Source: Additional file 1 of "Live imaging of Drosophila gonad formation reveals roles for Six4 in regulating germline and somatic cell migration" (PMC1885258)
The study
The authors use time-lapse fluorescence microscopy of living Drosophila embryos to follow the cell types that build the embryonic gonads, the primordial germ cells (PGCs) and their somatic partners, and test what the transcription factor Six4 does in this process.

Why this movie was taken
It is part of the basic description of PGC behaviour; no mutation is stated for this embryo. The embryo expresses an eGFP-Vasa fusion protein, which labels the PGCs (shown in greyscale, bright). The somatic gonadal precursors are not labelled and cannot be seen. Imaging covers stages 11–14, on a wide-field deconvolution microscope with a 20× objective. Each frame is a maximum projection of 30 deconvolved z sections 1 µm apart. Stacks were taken every 90 s, stated as over 12 hours; the file's 326 frames would cover only about 8 h at that interval, so the exact span is unsure. Single panel; no clock or scale bar is visible in the frames seen. The green strip at the right edge is not explained.

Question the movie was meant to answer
How do PGCs move and arrange themselves over this period, and how do the paths of individual cells compare?

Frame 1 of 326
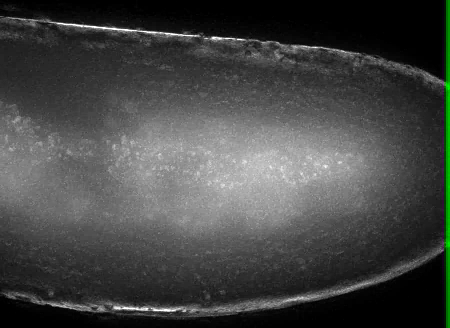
The embryo is building its gonads from two cell populations that arise apart and must meet. Primordial germ cells (PGCs) form at the posterior pole, are carried inside with the posterior midgut, then cross its epithelium and migrate into the mesoderm on both sides. From other work, lipid-phosphate phosphatases (Wunens) repel them from some tissues, while a signal dependent on HMG-CoA reductase attracts them to the somatic gonadal precursors (SGPs) of parasegments 10–12. During germ band retraction the two cell types normally associate and line up, then compact into a round gonad on each side by about stage 14. eGFP-Vasa, a germline RNA helicase, reports only the PGCs, so any SGP influence must be inferred from PGC behaviour. The movie asks whether individual PGCs take similar or different routes.

At the start, expected to be about stage 11, no compact gonad is present, and I cannot identify individual PGCs with confidence. The embryo's interior holds a diffuse glow and a band of fine specks along its long axis. Judged against the embryo's width, these specks look too small to be whole PGCs; they are probably yolk granules, with out-of-focus fluorescence adding to the glow. One frame cannot show which cells are migrating.

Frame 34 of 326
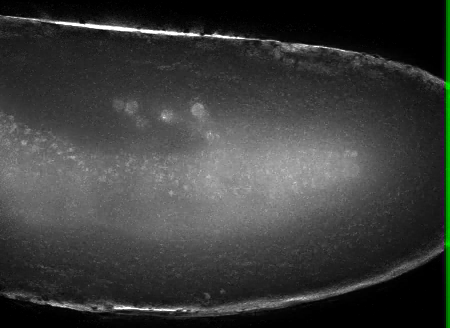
PGCs now come into view as separate round cells in the darker tissue beside the yolk, and at least three travel as individuals. Two touching cells part and shift toward the visible embryo pole, the leading one moving nearly twice as far as its partner. A third cell lags behind, if I have matched them correctly between frames. By the end about six labelled cells form a loose group, not a gonad.

The dark tissue also extends poleward along the yolk, so germ band retraction is probably carrying the cells together. Their changing spacing suggests active crawling on top of that drift, although uneven tissue flow or depth changes could contribute. PGCs rarely divide during migration, so the added cells most likely moved into the imaged depth.

These cells are several times wider than the specks, which supports the yolk reading. Bright dots inside some may be Vasa-rich germ granules.

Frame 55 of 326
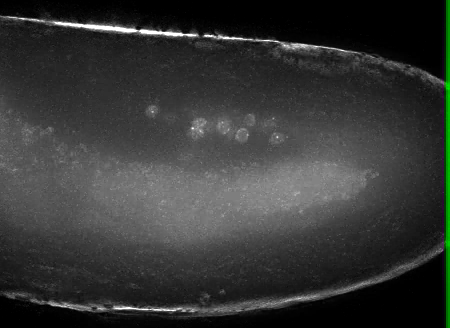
Germ band retraction is probably still carrying this PGC group toward the pole. Most labelled cells shift by similar distances while the dark tissue around them advances along the yolk, so shared transport explains more of this interval than individual crawling. Paths still differ: the rearmost cell moves only about half as far as most of the group, and the gap ahead of it widens severalfold. It may be less firmly attached to the moving mesoderm, or lie in slower tissue.

Cells also rearrange locally. Two rear neighbours come together and remain touching, while one large labelled body farther forward resolves into two separate cells. These were more likely overlapping in depth than dividing. The result is a loose, staggered row, not a gonad. Associating SGPs could be helping to align it, but they are unlabelled.

Some PGCs now show a rim of eGFP-Vasa around a dimmer centre, as expected for a cytoplasmic protein surrounding the nucleus.

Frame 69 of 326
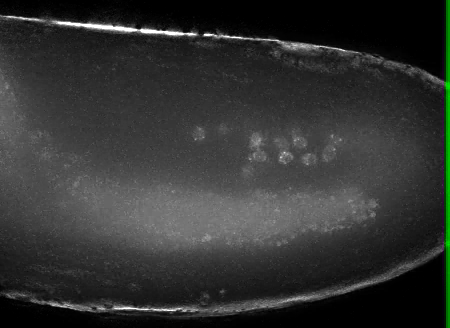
The PGC group is still riding poleward with retracting tissue, and the row nearest the yolk has begun to shorten and order itself, although the main group as a whole keeps almost the same length. Four cells in that row become roughly evenly spaced, with others in a second, staggered row. The leading cell of the yolk-side row first keeps pace, then slows while those behind continue, narrowing the front gaps; a cell at the front of the second row keeps going and overtakes it. This may be the start of alignment with SGPs in parasegments 10–12, although slower tissue ahead would also compress one row.

The cells also shift sideways as the yolk's near edge recedes by a similar amount, so most of that movement is probably shared tissue displacement. One middle cell moves slightly farther and joins the yolk-side row, and the touching rear pair spreads apart across the row. Together with the overtaking, this shows that neighbours slip past one another within the shared flow. The isolated rear cell still falls behind, covering about three quarters of the group's distance.

Two faint bodies travel with the group, so they are probably deeper PGCs, not new arrivals. No compact gonad exists yet.

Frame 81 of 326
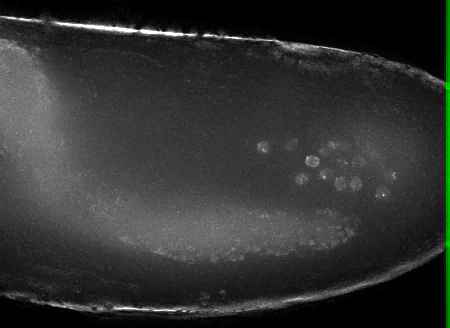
Germ band retraction is now swinging the PGC group around the posterior end of the yolk. Yolk swells into the space behind the retreating dark tissue while its posterior tip draws back. The PGCs keep moving poleward, but the front cells also turn toward the opposite side of the embryo, far more than the rear ones. This curved, graded path fits cells carried in tissue unfolding from a U-shaped bend, though guided crawling could add to it.

Within this flow, neighbours still change places. One middle cell outpaces those beside it and closes on the cell ahead, while the leading cell opens a gap. The neat row therefore breaks up, weakening my suggestion that SGP alignment had begun. The isolated rear cell now travels slightly farther than most of the group, so its earlier lag probably reflected its position in the moving tissue rather than a lasting inability to keep up.

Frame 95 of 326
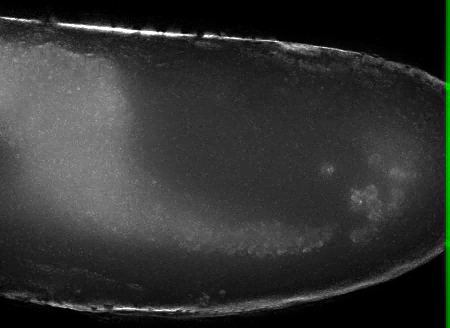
Germ band retraction is now carrying the front of the PGC group around the bend at the posterior end of the yolk while the rear still arrives. The leading cell stops advancing poleward, slides toward the probably ventral side and turns slightly anterior, passing just beyond the yolk tip. The rear cells keep moving toward the pole, so the group shortens along the embryo. This U-shaped path supports transport in unfolding mesoderm, as does the yolk filling a comparable distance behind the retreating germ band.

At least four middle cells end up in a touching, partly overlapping cluster. Converging flow and projection of different depths could produce this; stronger PGC–PGC or SGP contact is possible, but it is not yet a gonad. PGCs nearest the pole blur, probably as curving tissue takes them out of the sharply imaged depth, so fewer distinct cells does not mean cell loss. The isolated rear cell travels about as far as its nearest neighbours and remains separate, so being carried by the tissue has not been enough to bring it into the cluster.

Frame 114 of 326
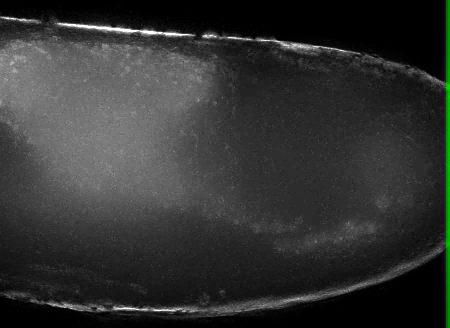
Germ band retraction is carrying the clustered PGCs around the posterior bend and probably feeding them anteriorly along the ventral side. The rounded cluster slides ventrally, then draws out into a narrow band whose leading end passes beneath the retreating yolk tip. Individual cells blur within it, so I cannot count them, and nearby yolk may add some signal. This stretching suggests that the earlier cluster was mostly crowding at the bend, not a stable gonad in the making. Aligned SGPs could be helping to shape the band, but tissue flow alone could produce it.

The isolated rear cell follows a similar path later: it moves poleward, slows at the bend, then turns ventrally, still behind the band. Another labelled round body, probably a stray PGC, appears on the opposite side of the dark tissue. It travels poleward at roughly the pace of the advancing yolk front, suggesting passive transport, and then disappears, probably by leaving the imaged depth.

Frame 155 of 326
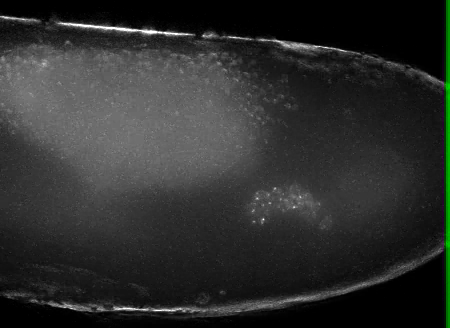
Germ band retraction appears to be finishing, and the PGCs are shifting from transport to assembly. The band moves anteriorly and shortens quickly at first, then its front stays close beneath the yolk's posterior end. Around the same time the yolk front also nearly stops advancing, supporting shared tissue flow as the main driver.

The cells nevertheless keep rearranging: the band thickens and bends into a compact arch while it rises dorsally by about two PGC diameters. The isolated rear cell continues anteriorly after the front has stopped and reaches the group's rear edge around frame 150, while another, fainter PGC remains just behind. Rearrangement without much anterior transport fits early gonad coalescence, in which SGPs normally ensheathe PGCs through E-cadherin-dependent contacts; here the SGPs remain invisible. The arch is not yet a round gonad.

Bright puncta are now clear within the PGCs, probably Vasa-rich germ granules, although better focus may explain their clarity. Many dimmer round bodies appear along the dorsal yolk edge. They are only about a third as wide as a PGC and match the yolk specks in size, so they are probably yolk granules or similar vesicles in yolk-associated tissue, not PGCs or whole hemocytes.

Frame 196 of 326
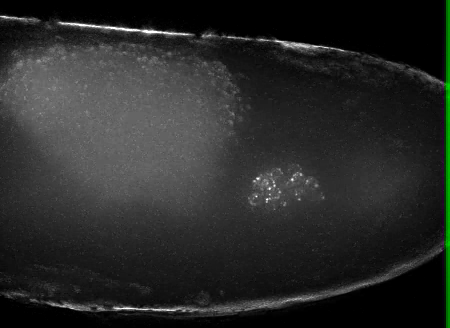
The PGCs are now coalescing, but they do so first by filling in, not by a lasting shortening. The front of the arch stretches anteriorly by more than a PGC diameter until about frame 170, with one cell standing out at its tip. The tip is then drawn back to about where it began, while the rear end stays nearly in place. The arch is therefore little shorter at the end than at the start, but its hollow ventral side has filled in. PGCs now press together in a dense, several-cell-thick mass that is not yet fully round. The second, faint trailing cell is drawn up against the rear edge and appears to have joined it.

The yolk's posterior edge withdraws anteriorly, opening a gap from the PGCs. The tip recoils in the opposite direction, so that recoil cannot be simple transport with the yolk. SGPs are the likely cause, though unseen here: in live membrane imaging they extend protrusions between PGCs, and those at the two ends move inward (PMC3530444). A modest dorsal shift of the whole mass may reflect surrounding tissue movement.

The round bodies at the dorsal yolk edge retreat with it, as expected of yolk-associated material. Yolk rounding may reflect enclosure by the midgut.

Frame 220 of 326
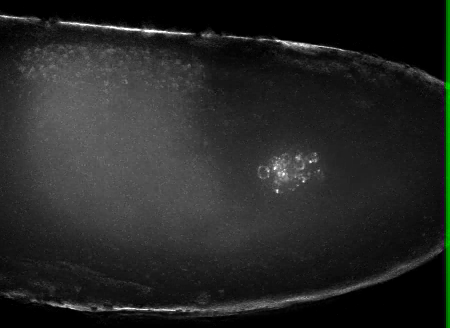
The gonad keeps compacting, mainly at its anterior end. The front of the PGC mass draws back, mostly early in the interval, while its rear hardly moves, so the mass shortens slightly and its puncta crowd toward the centre. Pulling by ensheathing SGPs probably drives this, although rotation or depth overlap could also concentrate the signal.

Cells still change position within the mass. One PGC at the anterior edge becomes exposed as its neighbours pull back, and it ends as a clear ring of eGFP-Vasa around a dim nucleus, attached at the tip. It may be less tightly held by SGPs, but this looks more like being left behind than crawling out. The gonad is therefore not yet smooth or round.

The whole mass also drifts steadily dorsally. Meanwhile the yolk withdraws anteriorly on its dorsal side, fastest late, and spreads posteriorly on its ventral side. This reshaping, probably by the midgut closing around it, shows that surrounding organs are moving too and could contribute to the gonad's drift.

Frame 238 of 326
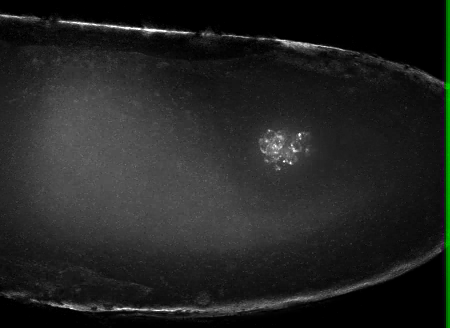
The gonad is now compacting mainly from its posterior end. The outlying anterior PGC is promptly reincorporated, its eGFP-Vasa ring pressed against its neighbours, which supports my reading that it was attached rather than leaving. After that the front barely moves, while the rear PGCs draw steadily inward, mostly late. The mass becomes about a fifth shorter but hardly changes in depth, leaving a rounded anterior cluster and a few rear cells beyond a shallow cleft. SGPs, unlabelled here, are probably pulling these cells together as they wrap them; some rotation of the mass in depth could also shorten it.

The whole gonad keeps drifting dorsally as the dorsal body surface draws away from the egg envelope, leaving a dark gap, and the round dorsal bodies fade. Together these suggest dorsal closure, with flank tissue moving up and carrying the gonad, although the embryo rolling slightly remains possible. The yolk meanwhile extends posteriorly beneath the gonad, so its reshaping by the gut continues.

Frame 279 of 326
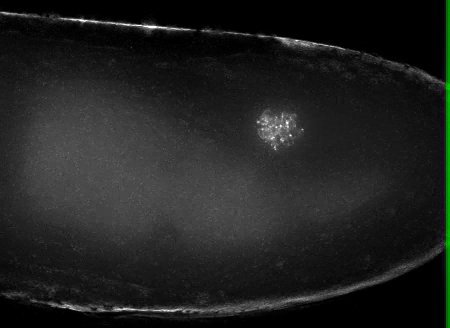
The gonad has now rounded up: its PGCs form one compact cluster roughly as long as it is deep. This happens in steps. The cleft between the anterior cluster and rear cells first shallows, then reopens dorsally, leaving two lobes, and fills only late as the protruding rear-dorsal cells are drawn in. SGPs probably supply the pull, although the gonad turning in depth could also hide or close the cleft. In other work, wrapping alone is not enough: in enabled mutants SGPs still ensheathe PGCs but those at the ends fail to move inward and the gonad stays long, and a model suggests that E-cadherin shifting to SGP–SGP contacts supplies the force (PMC3530444). A tiny bright point still projects posteriorly, so the surface is not perfectly smooth.

The gonad's dorsal drift slows and essentially stops around mid-interval, before the cleft closes, so this final rounding does not depend on that drift. The flank tissue carrying it may have reached its final position as dorsal closure ends.

Around it, the yolk continues shifting ventrally and posteriorly, and a notch appears late in its ventral edge. This may be an early midgut constriction, made by visceral muscle around the yolk-filled gut.

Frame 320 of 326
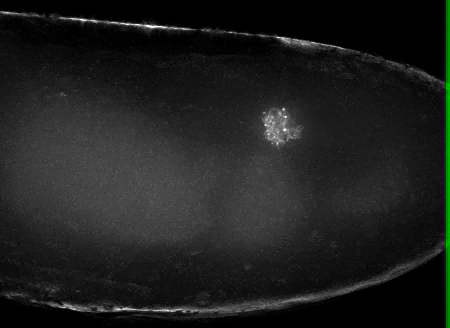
The gonad now largely holds its place and compact form while the gut around it divides into chambers. The PGC cluster is at its roundest early in this interval. A dim lobe then becomes visible at its posterior edge and is distinct by the end, as the brighter part narrows. This is probably one or a few PGCs brought into view by the gonad turning in depth, or partly displaced by moving tissue. It stays attached, so it does not show the gonad coming apart, but the rounding I described last time was not a final shape.

The yolk notch deepens steadily, shifts posteriorly and becomes a dark cleft across most of the yolk's depth, supporting a midgut constriction. A second gap, clear earlier, sets off a faint posterior chamber. Visceral muscle probably squeezes the gut at these sites. In other embryos such constrictions follow stage 14, so this one may be older than the stated range.

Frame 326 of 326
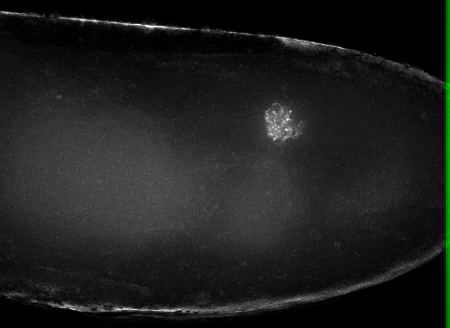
The gonad stays intact as a compact cluster over these last few frames, so its PGCs appear to have settled into stable contact. The dim posterior lobe remains attached and varies from frame to frame without a clear trend, which supports neither cell loss nor final incorporation. Dim, probably nuclear centres ringed by eGFP-Vasa are still visible within the mass. The whole gonad shifts slightly dorsally and posteriorly, by only about a twentieth of its depth each way and mostly early. Because the cluster moves as a unit, surrounding tissue is probably carrying it, possibly the gut or contracting body-wall muscle.

The midgut cleft persists. It broadens ventrally and becomes shallower toward its dorsal end, while the chamber behind it barely changes. This is reshaping around an existing constriction, not clear further closure, and changing depth could contribute.

Across the movie, the PGCs shared one broad route around the posterior bend but differed in timing and neighbours, and a straggler still reached the group. Tissue transport probably set most of that route; the SGPs' part in compaction remains an inference, because they are unlabelled.

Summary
Drosophila gonads form when PGCs join somatic gonadal precursors (SGPs), which this movie cannot show. Times assume 90 s per frame and would be longer if the stated 12 h is right. No labelled cell was confidently identifiable at the start. By about 0.8 h (frame 34), separate PGCs formed a loose group and moved posteriorly, probably carried largely by germ band retraction. At 1.7 h (frame 69) they stood in two staggered rows, which then broke up. Between about 2 and 3 h (frames 81–114), they rounded the posterior bend and turned anteriorly beneath the yolk. By 3.9 h (frame 155), bulk transport had slowed and they formed an arch. The arch stretched, recoiled and filled in by 4.9 h (frame 196), then shortened through a two-lobed mass at 5.9 h (frame 238) to a compact cluster near 7 h (frame 279), ending at about half its length at frame 155. Inward movement of SGPs probably drove the compaction. Meanwhile the gonad drifted dorsally and the midgut apparently began constricting.

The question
The movie answers this partly. PGCs shared a broad U-shaped route: posteriorly as separate cells (frames 34–81), around the bend (81–114), then into an arch (155) and a compact cluster (279–326). Individual paths differed in timing, speed and neighbours. Touching cells separated, some cells overtook others, and one isolated rear cell lagged but reached the group's rear edge by about frame 150; a second, fainter trailing cell apparently joined by frame 196. Crowding from about frame 95 prevented continuous tracking of most cells. Earlier migration out of the midgut was not seen. With neither mesoderm nor SGPs labelled, and depth collapsed by projection, active crawling cannot be separated cleanly from tissue transport. The paper's Six4 mutant movie offers a partial test: PGCs there also travel to the posterior bend and around it, but split into separate clusters, with many staying behind. The broad route therefore seems not to need Six4, while gathering into one gonad does.

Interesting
1. The straggler rounded the bend late, kept moving after the group's front stopped, and reached its rear edge. It may have crawled toward SGPs or ridden in later-moving tissue. I am confident it caught up, but not how. Track PGCs in 3D against labelled mesoderm, and repeat with HMG-CoA reductase-dependent guidance disrupted.

2. Compaction was uneven: after the arch stretched and recoiled, the anterior end drew in first, then the posterior, and a cleft shallowed and reopened before closing. Live imaging elsewhere shows anterior and posterior SGPs moving inward, and enabled mutants ensheathe PGCs yet fail to compact (PMC3530444), so the two ends may be pulled in separately from wrapping. I am fairly confident of the shape changes, though rotation could mimic some. Label SGP membranes and PGCs together, time the two ends, and repeat in enabled mutants or with SGP–SGP contacts cut by laser.

3. The gonad moved dorsally by about two of its final diameters after frame 155, and the drift paused before the cleft closed. Flank tissue may carry it during dorsal closure, separately from final rounding. The gonad also rises in the paper's wild-type SGP movie, so the movement is not peculiar to this embryo, although rolling is not excluded; its cause is uncertain. Image epidermis and gonad together in closure-defective embryos.

